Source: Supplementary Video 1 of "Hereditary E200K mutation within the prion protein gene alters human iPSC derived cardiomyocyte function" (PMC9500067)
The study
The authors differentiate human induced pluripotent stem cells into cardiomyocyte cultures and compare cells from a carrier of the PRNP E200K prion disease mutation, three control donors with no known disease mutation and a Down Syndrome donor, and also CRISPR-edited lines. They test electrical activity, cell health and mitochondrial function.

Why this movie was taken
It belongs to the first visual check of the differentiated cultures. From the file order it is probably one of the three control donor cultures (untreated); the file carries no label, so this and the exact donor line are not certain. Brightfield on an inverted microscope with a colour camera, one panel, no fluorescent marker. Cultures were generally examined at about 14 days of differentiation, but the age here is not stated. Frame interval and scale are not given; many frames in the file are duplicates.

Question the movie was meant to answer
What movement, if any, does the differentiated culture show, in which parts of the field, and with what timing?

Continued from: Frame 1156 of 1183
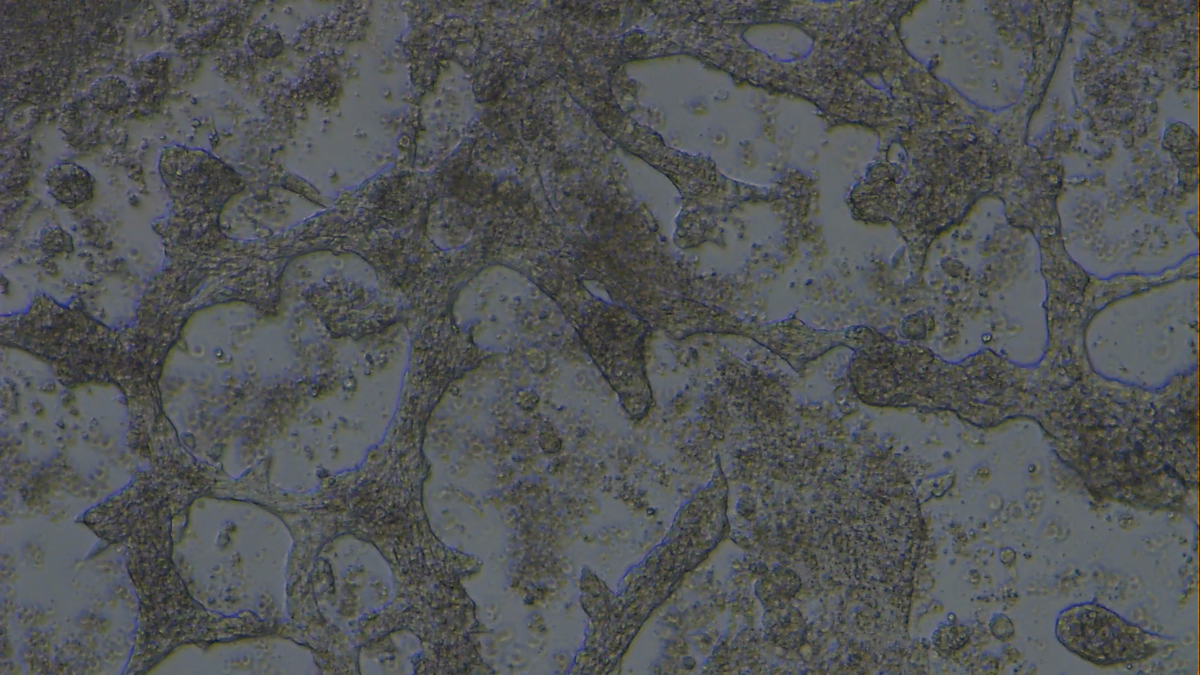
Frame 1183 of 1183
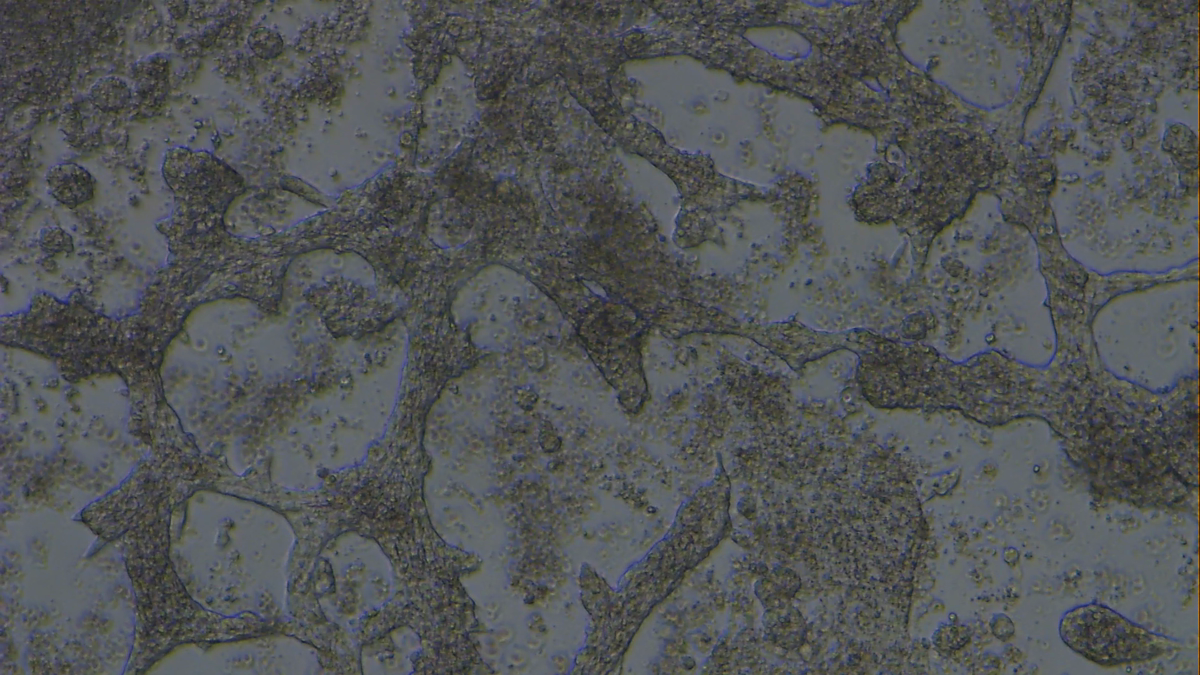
The beat reaches the rest of the network, and the movie ends before the network relaxes. The central tongue's node becomes denser and is drawn up as far as in earlier beats, with the left-hand gap still narrowed nearly to its minimum and the left-hand cords just starting the slide that precedes their recoil. This keeps the order of left-hand cords first and tongue a little later.

The far-side cords respond last. They are pulled toward the centre by frame 1161, probably towed by the contracting left and central tissue. The thick cord then reverses by 1169 and holds an outward position, with the tapered clump shifting the same way, while the upper far-side cords stay drawn in toward their own dense node. This repeats the shape at frame 1051. It supports a late contraction both in the upper far-side node and in tissue just outside the view, with excitation travelling across the field through gap junctions, although a separate pacemaker there cannot be excluded.

Overall, the culture beats spontaneously and reversibly across connected cords, in a repeated regional sequence with uneven pauses. Displacement alone cannot show which segments contract and which are pulled.

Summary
The cells form a branching network of multilayered cords that beats spontaneously and reversibly. In iPSC-derived cardiomyocytes generally, pacemaker-like activity triggers calcium entry and release, sarcomeres shorten, gap junctions pass excitation on, and calcium removal allows relaxation. None of these steps is visible in brightfield, so they are inferred here from movement.

The movie contains 12 beats. The first is already starting at frame 1 and ends near 51; the others begin near frames 115, 213, 287, 375, 459, 601, 663, 739, 865, 1023 and 1153, and the last is cut off. Each completed beat lasts about 50 frames with nearly constant displacement in the left-hand cords and tongue, and the network returns to the same resting shape each time (for example around 101, 451 and 1149), so the cords recoil elastically without progressive contracture.

Within each beat the oblique cord below the tongue and the left-hand cords move first, the central tongue follows about 2 frames after the left-hand cords, and the far-side cords 6 to 9 frames after them. The left-hand cords recover first, then the tongue, with the upper far-side cords latest or level with it. Rests between beats range from about 14 to 106 frames.

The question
The movie answers this largely. It clearly shows repeated contraction and relaxation in the left-hand cords, the oblique cord, the central tongue and its node, and the far-side cords. Frames 101, 451 and 1149 show rest, and 751 and 1183 show contraction. Most loose clumps and debris stay nearly still apart from a slow, uniform drift much smaller than the beats, which argues against stage movement or flowing medium. Regions overlap in contraction but are not simultaneous: 326, 501, 701 and 776 show the tongue still bunched while the left side reopens, and 1153–1183 shows the spread of a beat from start to full contraction. The rhythm is irregular: intervals run from about 62 to 158 frames, averaging about 105 with a spread of about 30%, while beat duration hardly changes. The missing time scale prevents a rate in beats per minute. Which segments contract actively and which are pulled is also unresolved.

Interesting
First, movement starts at the lower and left edge of the view and reaches the tongue and far side in a fixed order. This could mean a pacemaker outside the view and slow conduction, or regional differences in excitation-contraction coupling; in iPSC-cardiomyocyte sheets contraction need not begin in the order of electrical excitation [PMC7511828]. I am confident of the mechanical order but not of its cause. Calcium or voltage imaging with simultaneous motion tracking, plus a gap-junction blocker, would separate these.

Second, the thick far-side cord is tugged inward for a few frames early in every beat and then held outward until relaxation, so the inward shape at 751 and the outward shape at 1051 are two phases of the same sequence. Probably the central network tows it first and tissue beyond the view then contracts. I am confident of the reversal and moderately so of the explanation. A wider field with traction-force mapping, or cutting one cord, would test it.

Third, the delay between the left-hand cords and the far side is longer after short intervals (about 8 to 10 frames after 62 to 76) than after long ones (about 6 to 7 after 84 or more), while the delay to the tongue does not change. This fits conduction slowing where the far-side path has not fully recovered, but slower contraction there, or mechanical carry-over from the previous beat, is possible. Confidence is moderate with 11 beats. Pacing at several fixed rates on multielectrode arrays would test it, and longer timestamped recordings would show whether the uneven rests come from the pacemaker or from blocked conduction.

